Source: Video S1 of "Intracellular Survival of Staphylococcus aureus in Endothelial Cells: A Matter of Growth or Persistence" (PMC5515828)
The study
The authors infect cultured human endothelial cells (EA.hy926 line) with the methicillin-resistant Staphylococcus aureus strain USA300 and follow what becomes of the internalized bacteria, using colony counts, confocal and electron microscopy and live imaging.

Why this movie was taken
It is the full-field time lapse used to follow bacteria and host cells at the single-cell level. A confluent monolayer was infected with wild-type USA300 expressing GFP (about one bacterium per cell, 1 h), washed, then kept in gentamicin, which kills extracellular bacteria but enters host cells poorly. Filming began 1 h after infection. Single panel: grey, transmitted light (median projection); green, USA300-GFP (maximum projection over Z); red, propidium iodide, marking DNA of dying or permeable cells. Yellow or orange is green and red overlapping. The text gives one image every 20 min for 64 h; the printed clock reads 00:00:00 to 28:45:00 (hours first) in the usable frames, and its exact step is uncertain. Scale bar 50 µm.

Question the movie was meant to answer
What happens over time to individual internalized bacteria and to the cells that contain them?

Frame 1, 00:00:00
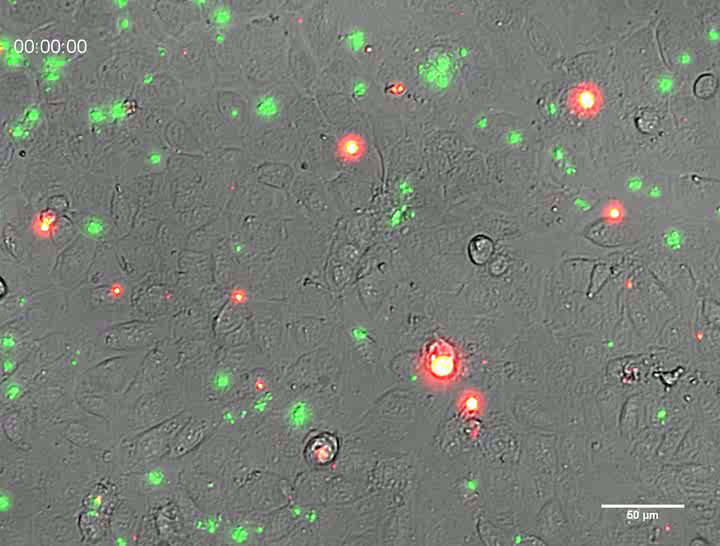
The endothelial monolayer is mostly intact at this point and already carries its bacterial load: most cells lie flat and spread, while a minority hold GFP-positive *S. aureus*. In other work, staphylococcal fibronectin-binding proteins bridge through fibronectin to host α5β1 integrin, and the cell engulfs the bacterium into a vacuole that normally matures toward a lysosome. There the bacterium may be killed, persist, or multiply, and its toxins can damage the vacuole and the host membrane. With gentamicin suppressing growth outside, later GFP expansion should mainly report intracellular replication, and propidium iodide entry will report loss of membrane integrity.

Infection is very uneven despite the average dose of one bacterium per cell. Many cells show no GFP, others hold small spots, and one region near the top holds a large cluster, probably because staphylococci clump or some cells took up several. The projection cannot prove that every cluster is internal.

A few compact or rounded bodies are already propidium iodide-positive, so some cells were dying or dead before filming. Their yellow cores may be bacteria within dead cells, but signal this bright could also be bleed-through. Most GFP clusters lie in areas without propidium iodide, so carrying bacteria has not yet permeabilized most hosts.

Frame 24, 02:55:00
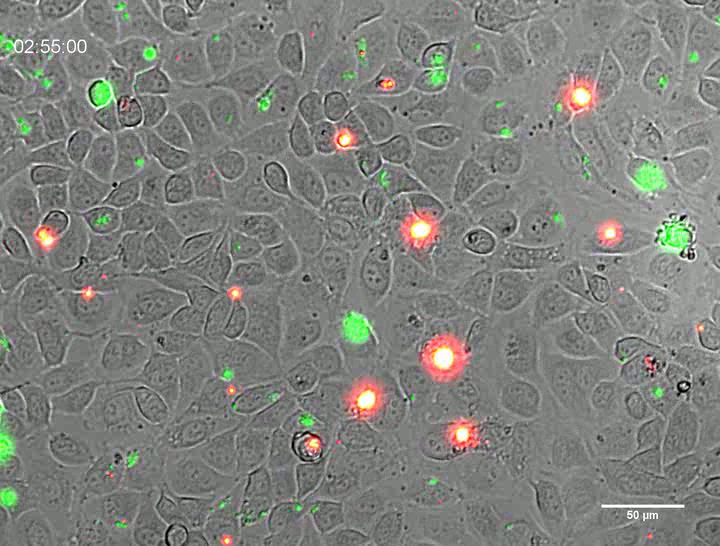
The intracellular bacteria are now splitting into two fates. In a few hosts *S. aureus* is replicating: one small GFP spot near the centre swells steadily into a mass about 20 µm wide, probably several doublings, and similar masses fill two hosts at the right and a rounded one at the upper left. Most other spots stay small, dim or disappear, including much of the large cluster near the top, which suggests killing, dispersal or loss of GFP; focus also shifts, so fading alone does not prove death.

The heavily loaded hosts still exclude propidium iodide, although one at the right has blebbed, so its cytoskeleton is failing before its membrane leaks. Conversely, two cells became propidium iodide-positive within 25 minutes, beside GFP clusters but without visible bacterial expansion; early toxin damage is possible. Their immediate bright yellow cores favour bleed-through over bacterial growth. The sharper cell outlines probably reflect focus, so they are weak evidence of cell retraction.

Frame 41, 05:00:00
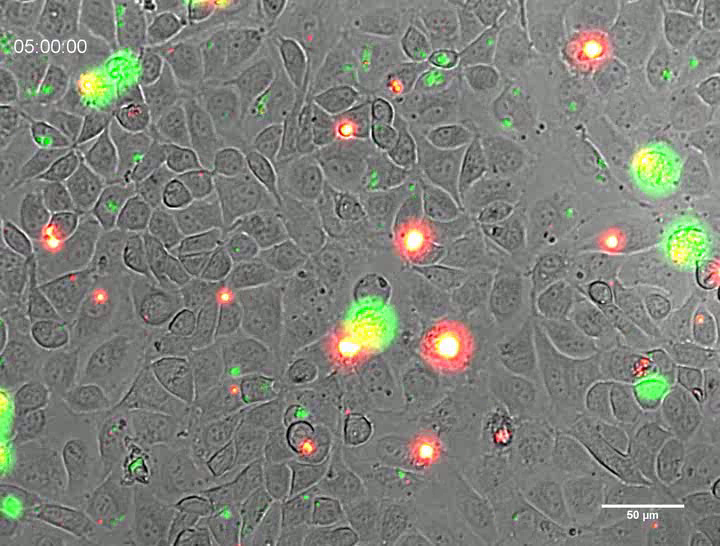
The heavily infected hosts are now dying, and in a consistent order: *S. aureus* fills the cell, the host rounds up and often blebs, then propidium iodide enters. The central host goes from flat to rounded by 03:20. The blebbed host at the right becomes propidium iodide-positive around 03:45, over an hour after blebbing was visible; its neighbour blebs by 03:20 and stains by 04:35, and the rounded upper-left host stains by 04:10. The signal is off-centre in some, as expected for a nucleus pushed aside, and these GFP masses earlier lacked it, so bleed-through is less likely. The central host still excludes dye at 04:10 and shows overlap from 04:35, but the adjacent dead cell's glow leaves its own leakage uncertain.

Detachment and blebbing before leakage suggest cytoskeletal collapse, probably toxin- or caspase-driven, then membrane failure. The GFP masses reach about 30 µm and level off as dye enters; their halos partly reflect hosts lifting out of focus.

Replication is also asynchronous: a second upper-left host and one at the lower right fill only now, the latter still excluding dye. Most small GFP spots show no expansion and their hosts stay intact, but one lower-left host with only a small GFP patch collapses into a blebbing, granular, dye-free body at 04:10, so a filled cell is not required for death.

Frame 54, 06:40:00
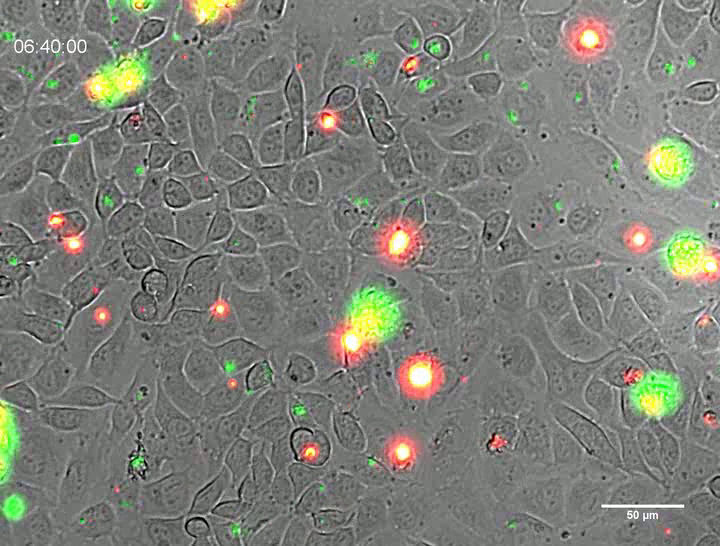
The two hosts that filled late with *S. aureus* now reach the same end, which strengthens the order of replication, rounding, then leakage. The lower-right host carries its bacteria as a sharp-edged crescent at 05:25, rounds into a mass about 30 µm wide, and admits propidium iodide by about 06:15. The second upper-left host stains around 05:25.

Masses that stained earlier barely expand further. Gentamicin probably enters through the failed membrane and halts growth, though exhausted space or nutrients would look similar; persistent GFP does not prove the bacteria are alive. No new masses appear in cells beside them, so spread is not evident. The compact lower-left mass still excludes dye, and most small GFP spots remain small.

Rounding alone does not mean death: at the left, a cell without visible GFP rounds by 05:50 and gives way to two adjoining dye-free cells by 06:15-06:40, probably mitosis. The surviving monolayer is apparently still proliferating.

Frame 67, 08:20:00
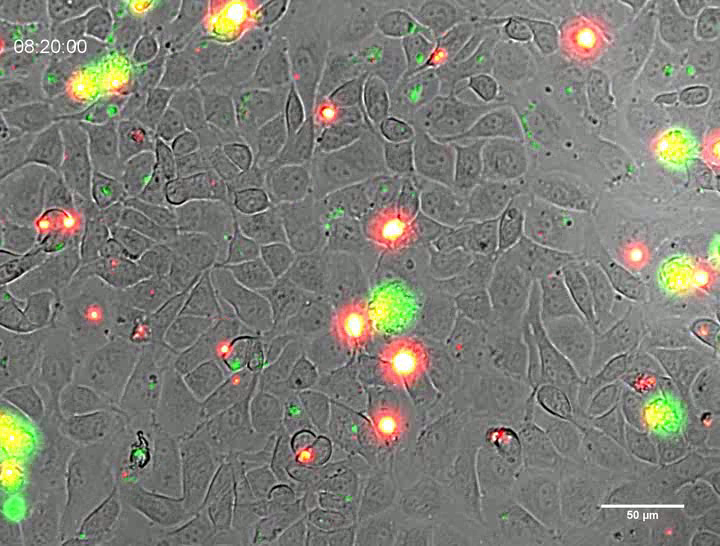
The first wave of *S. aureus* replication has largely run its course, and the monolayer persists around its casualties. The large GFP masses at the upper left and right no longer expand; several shrink slightly and become more propidium iodide-dominated. This fits arrested bacteria in permeable hosts, although focus and settling could shrink the halo too. At the left edge, a loaded host coming further into view shows strong propidium iodide overlap by 07:30, probably another leakage event.

The central host is instructive: as its dead neighbour separates, the overlap weakens on the far side, so part of it is glow. Yet its core still stains strongly at 07:55 with the corpse about 24 µm away, farther than a lone corpse's halo reaches. This host has probably been permeable since some point after 04:35, an hour or more after rounding. Its mass doubled in width from about 17 to 34 µm between 02:55 and 05:00 and has not grown since, so its plateau began about when dye could first have entered. That fits gentamicin entry, though crowding or nutrient limits remain possible. No sharp dye-filled nucleus is visible, probably because the bacteria obscure or displace it.

Small GFP spots still show no expansion, and nearby cells remain largely dye-free.

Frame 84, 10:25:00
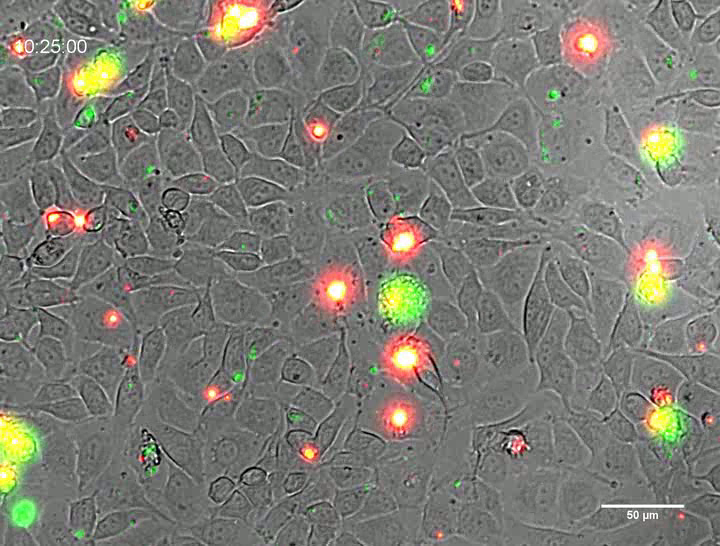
Quiet intracellular *S. aureus* are now riding in hosts that change shape but survive. Near the centre-left, two neighbouring cells each carry their own GFP: the larger a compact cluster, the smaller scattered spots along one edge. The smaller host, already contracted into a small round body, respreads between 08:20 and 09:10, and the larger one flattens beside it, both dye-free. Because both cells were separate and loaded before the rounding, this is contraction and recovery rather than a division that shared out bacteria. Their spots barely grow over two hours, consistent with dormant, contained or dying bacteria; GFP alone cannot distinguish these.

The central host keeps its GFP mass at about 30 µm. Its dead neighbour is over 30 µm away by 09:35, beyond the reach of a corpse's halo, yet the core of the mass still stains. Glow therefore cannot explain it, and the host is most likely permeable; the diffuse stain may lie on released host DNA or on dying bacteria. The right-hand mass gains overlap at its core, consistent with continuing dye entry. Other loaded corpses persist without obvious spread to surrounding cells.

At the left, a cell without visible GFP is blebbing by 10:25 while excluding dye, so early death is possible without visible bacterial replication.

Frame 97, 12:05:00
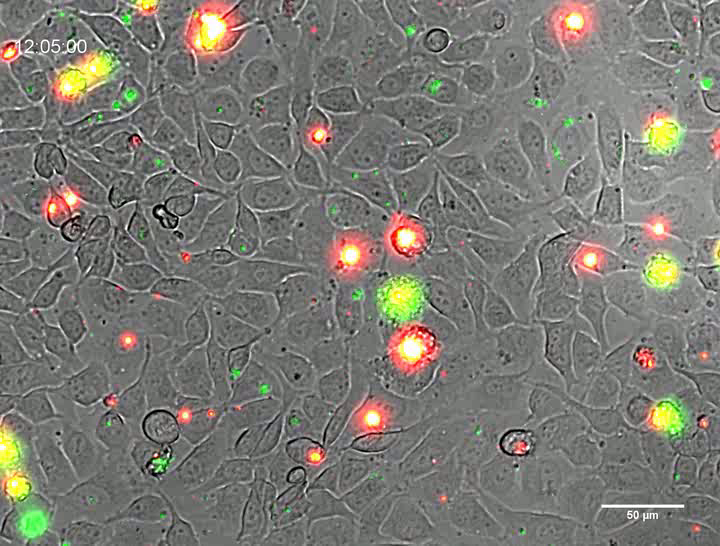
The surviving endothelium is carrying the infection's leftovers around rather than spreading it. Near the central mass, a small GFP cluster moves about 45 µm in 100 minutes, apparently within an elongated migrating cell, without obvious growth. Host migration can therefore relocate quiet *S. aureus* without new infection.

Propidium iodide-positive corpses also shift, probably pulled or pushed by living neighbours. At the right, one separates from a GFP mass and ends up about 40 µm away, so that mass's overlap was partly glow from adjacent corpses; the dye core that remains shows the loaded host itself has leaked. Below the central mass, a cell edge curves around a corpse from about 11:40, possibly early engulfment, though simple crowding would look similar.

The central mass stays just under 30 µm wide, and its dye overlap strengthens while the nearest corpses lie about 30 µm off. This supports a leaky host whose contents, perhaps including dying bacteria, go on taking up dye. The blebbing cell at the left remains lobed and dye-free, consistent with apoptosis before leakage. Two other dye-free cells are round by 12:05, probably entering mitosis, but neither has divided yet.

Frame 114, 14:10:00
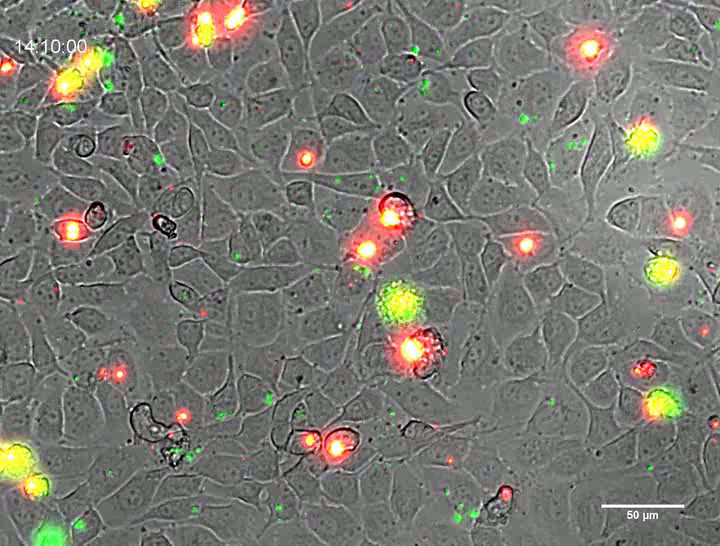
The monolayer now seems to be clearing its dead as much as losing cells. Several propidium iodide-positive corpses come to lie within the outlines of flat neighbours: one at the right is carried about 40 µm and ends inside such a cell, and another, below the central mass, acquires a sharp oval rim by 14:10. This strengthens the engulfment idea, since endothelial and other non-professional phagocytes are known to take up corpses (PMC5712531), but a projection cannot exclude overlap.

A small corpse at the lower right belongs to the same clearance. It has held condensed, dye-positive DNA since about 04:10, and from 12:30 it is displaced steadily through the monolayer by its neighbours; it is a late apoptotic remnant, not a new death. At the lower left, the round dye-free cell stays round through 13:45, then draws out into two lobes by 14:10. A slow division fits best, though early death would also change its shape.

The large *S. aureus* masses do not grow. The upper-right one gains dye overlap away from any obvious corpse, favouring leakage in its own host; the central host likewise keeps a stained core beyond the reach of corpse glow. Small GFP spots remain small.

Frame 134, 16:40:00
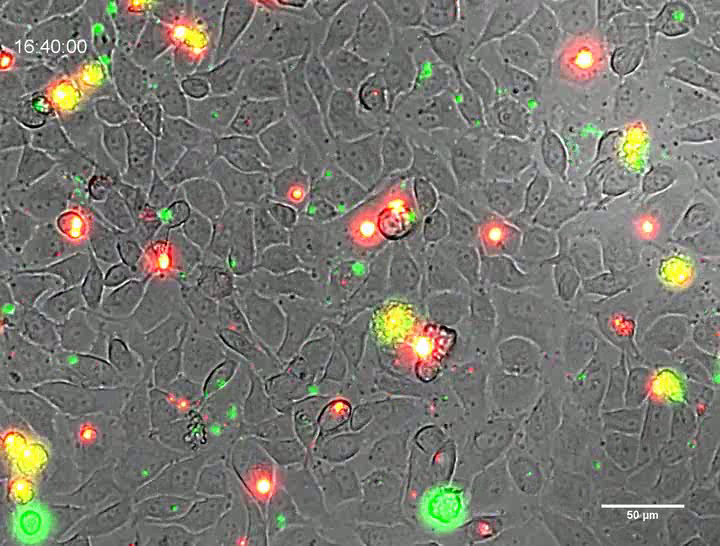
The quiet *S. aureus* reservoir is still alive and can reactivate, about 14 hours into filming. In a lower-centre cell, scattered GFP spots condense and brighten by 14:35, become a mass about 17 µm wide by 15:00 and fill a rounded host about 25-30 µm across by 16:15. That speed fits several doublings rather than clumping alone. Its trigger is unseen: in epithelial cells, escape into the cytosol precedes such growth (PMC8443034), but in primary endothelium USA300-lineage bacteria can multiply while still inside LAMP-1-positive vacuoles (PMC7714425).

A second loaded host at the lower left had carried a compact dye-free mass for many hours. It blebs at 15:00-15:25, is sharply round by 15:50, and its GFP widens to about 30 µm by 16:40. Both hosts still exclude propidium iodide, repeating the earlier order of filling, then rounding, before any leakage. Most other small spots stay small.

The shrunken dark corpse without obvious GFP at the left stays almost dye-free until 15:50, then stains by 16:15-16:40, probably late membrane failure after apoptosis. The lower-left lobed cell resolves into two rounded daughters by 14:35-15:00 that are flat and dye-free by 15:50, so it was a division. Below the central mass, one corpse loses its oval rim as it separates from its still-rimmed companion, weakening the engulfment reading for it.

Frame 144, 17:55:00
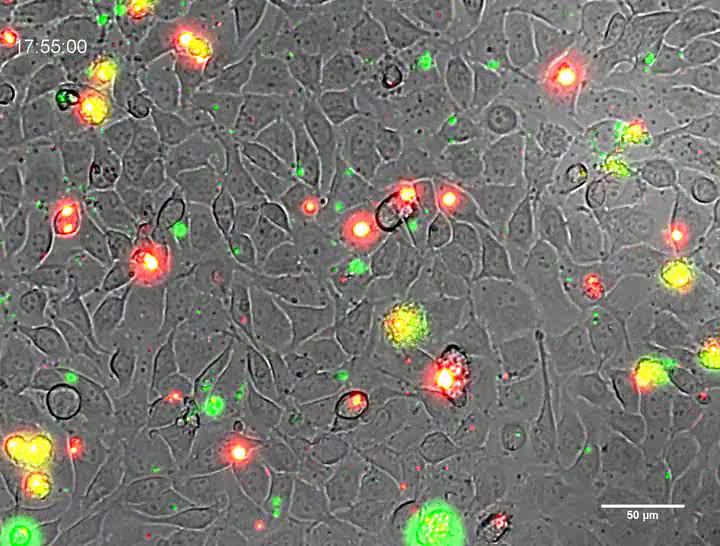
The reactivated lower-centre host now starts to lose its membrane barrier. Its GFP mass grows from about 29 to 35 µm by 17:30 and turns mottled, and propidium iodide appears in its core by 17:55, about an hour and forty minutes after it was filled and rounded. Filling and rounding again precede leakage, although part of the extra width may be halo from a host lifting off. Expansion stops as dye enters, as expected if gentamicin enters too. The loaded lower-left host shows only a faint central dye speck from 17:30. A small GFP cluster at the lower left swells from about 7 µm at 17:05 to 13 µm at 17:55, probably another reactivation. Another, at the left above a bright corpse, brightens more slowly, from about 8 to 11 µm, inside a dye-free cell.

The central mass separates clearly from its neighbouring corpse and keeps its dye overlap, confirming that the stain is its own; diffuse bacterial or released host DNA may be staining.

At the upper right, the dye-positive loaded corpse splits into two pieces by 17:30, probably pulled apart by moving neighbours. This could scatter bacteria, but no new infection follows yet. At the left, a dye-free cell rounds progressively; mitosis or early death are both possible.

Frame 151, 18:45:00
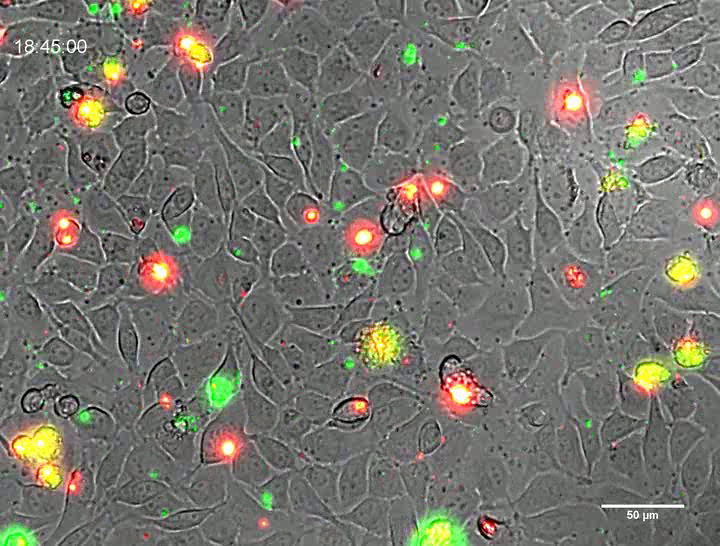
A second quiet *S. aureus* reservoir has now clearly reactivated. The small lower-left GFP cluster grows from about 13 µm to fill a tapered host roughly 20 by 25 µm by 18:45, with a marked jump by 18:20. Its signal now follows the shape of a still-attached, dye-free cell, so bacteria probably spread through the cytosol before the host rounds. This fits vacuolar escape, though no vacuole marker shows it.

The earlier reactivated lower-centre host stains more widely, its propidium iodide signal spreading from a core to much of the mass while the GFP no longer expands. Leakage that began before 17:55 is therefore progressing. Weak overlap also strengthens in the loaded lower-left host.

At the left, the slower cluster above the bright corpse reaches about 12 µm, several times its earlier signal, yet its host stays dye-free. Growth can thus be modest without immediately killing the cell.

The rounded dye-free cell at the left elongates by 18:20 and becomes two round cells by 18:45, so its rounding was mitosis rather than early death. Endothelial cells thus still divide beside heavily infected corpses, whose GFP masses show no clear growth.

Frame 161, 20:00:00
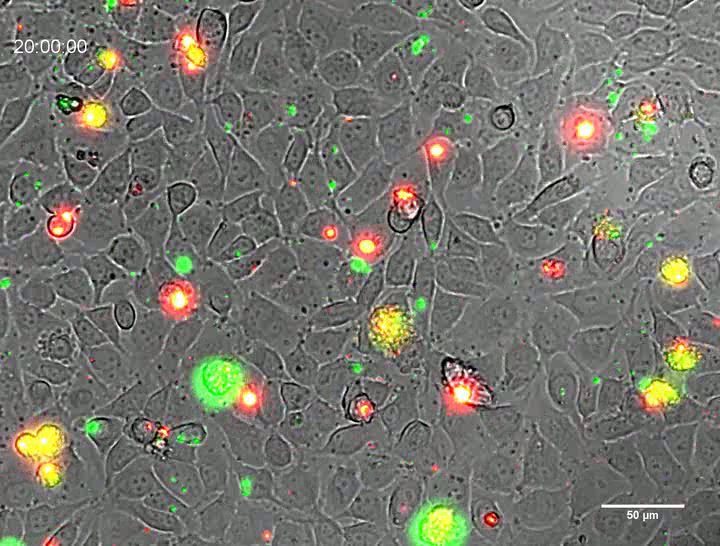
The second reactivated host, at the lower left, now completes the shape change expected after *S. aureus* fills it: the tapered, attached cell shortens by 19:10, rounds by about 19:35, and by 20:00 is a mottled GFP mass roughly 33 µm across. Bacterial load probably precedes loss of adhesion and cytoskeletal tension, although lift-off adds some halo. In epithelial cells, a staphylococcal protease released in the cytosol causes such rounding (PMC8443034), but no toxin is tested here. Its core has no propidium iodide at 19:35 and a first small patch at 20:00, with the nearest corpse about 25 µm away, so leakage may begin within half an hour of rounding.

The lower-centre host keeps its dye-positive core, supporting sustained leakage rather than a passing overlap, and its mass barely widens. The slower cluster above the bright corpse levels off near 12 µm in a dye-free cell.

The lower piece of the split upper-right corpse is carried on by neighbours and by 20:00 sits on a dark-rimmed round body; the upper piece loosens into spots. At the lower left, GFP spots separate from granular debris and come to lie within an oval dye-free cell's outline; uptake is possible, but so is overlap. Neither place shows new replication.

The recent mitotic daughters appear to flatten, while a dye-free cell above them blebs from 19:35, possibly early apoptosis.

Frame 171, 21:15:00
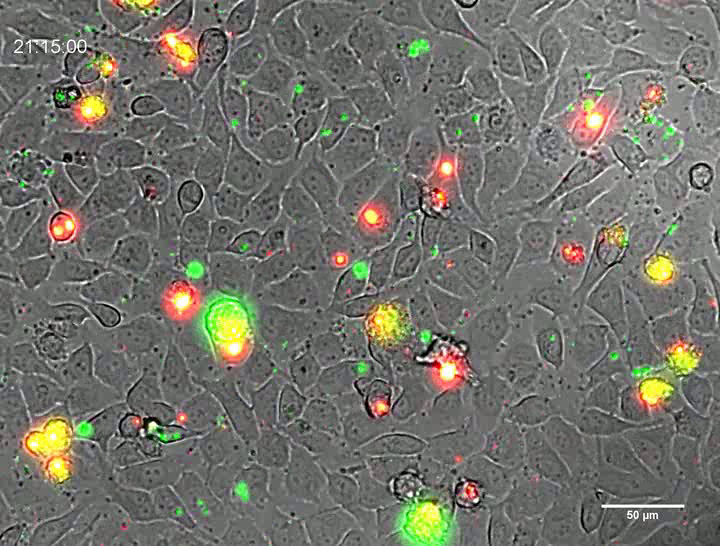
The second reactivated host probably loses its membrane barrier now, within about an hour of rounding. The small propidium iodide patch of 20:00 is clear within its *S. aureus* mass at 20:25 and fills its centre by 20:50-21:15, giving the same order as before: filling, rounding, then leakage. The adjoining corpse presses against it during this time, so part of the overlap, especially on the facing side, is glow. The GFP mass still widens to about 36-40 µm before levelling off, some of which is halo, so growth may continue briefly after leakage begins. The lower-centre host keeps its dye-positive core without expanding.

Damage also appears in lightly loaded cells. At the upper left, a cell with scattered GFP spots blebs from 20:25 without a large bacterial mass or clear dye entry, suggesting early apoptosis, perhaps driven by toxins. Beside the lower-centre host, a dye-free cell without obvious GFP rounds by 20:50 and looks rough-edged by 21:15. Bystander injury is possible, but so is mitosis. Most small GFP spots remain quiet.

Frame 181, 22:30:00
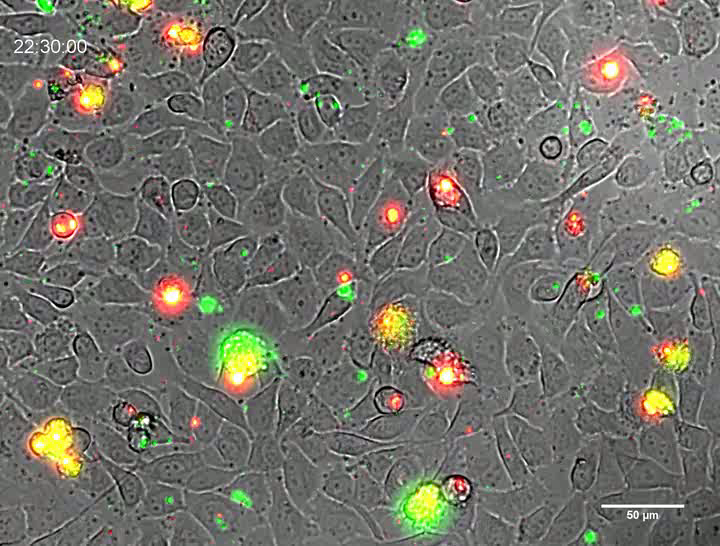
The second reactivated host, left of centre, no longer expands and is fraying at its edge. By 22:05-22:30 GFP-positive fragments protrude from its smooth rim, and the *S. aureus* mass is about 30-35 µm wide, no larger than an hour before. Propidium iodide overlap is strongest on the side facing the attached corpse, part of it glow, but the centre of the mass also stays stained with the corpse about 23 µm away, so the host itself is probably permeable. The lower-centre mass keeps its dye-positive core and does not expand.

The survivors look resilient. The rough-edged cell beside the lower-centre host is no longer round by 22:05 and shows no dye, so mitosis is now likelier than bystander injury, though detachment is possible. Another dye-free cell near the second host rounds at 21:40, becomes lobed and is flat by 22:30, probably another division. The blebbing upper-left carrier still excludes dye, so blebbing there has not led quickly to membrane failure.

At the right, the lower piece of the split loaded corpse, now beside a dark-rimmed body within a living cell's outline, loses most of its GFP, consistent with engulfment and digestion, though dispersal is possible. Most small GFP clusters remain quiet.

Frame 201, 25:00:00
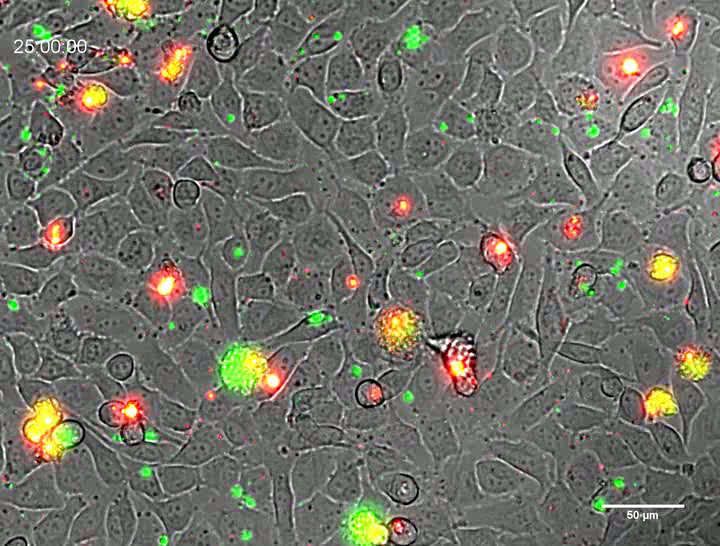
The small lower-left host that looked like granular debris now loses its membrane barrier. Dark, lobed and mostly free of propidium iodide since it blebbed some 20 hours earlier, with scattered GFP, it stains brightly by 25:00. No large *S. aureus* mass formed first, so this is probably late leakage from an already dying cell.

The second reactivated host remains a compact mass about 30 µm wide. As the attached corpse moves around it from below to the side, the brightest dye overlap follows, so that part is glow; the core keeps weaker stain with the corpse about 22 µm away, which favours partial leakage.

Beside the lower-left dead cluster, a dye-free host that has carried a GFP cluster for hours is drawn against the corpses, hiding its signal briefly at 22:05-22:30; it reappears rounded at 22:55 with about 10-12 µm of GFP and little growth afterwards. This is a displaced carrier, not a new infection.

Two quiet clusters in flat cells diverge. One, above the second host, widens from about 5 to 8 µm, perhaps a slow reactivation; the other, near the bright corpse, holds at about 12-13 µm. At the right, GFP spots gather around the dark-rimmed body carried from the split corpse. Most other small spots remain quiet.

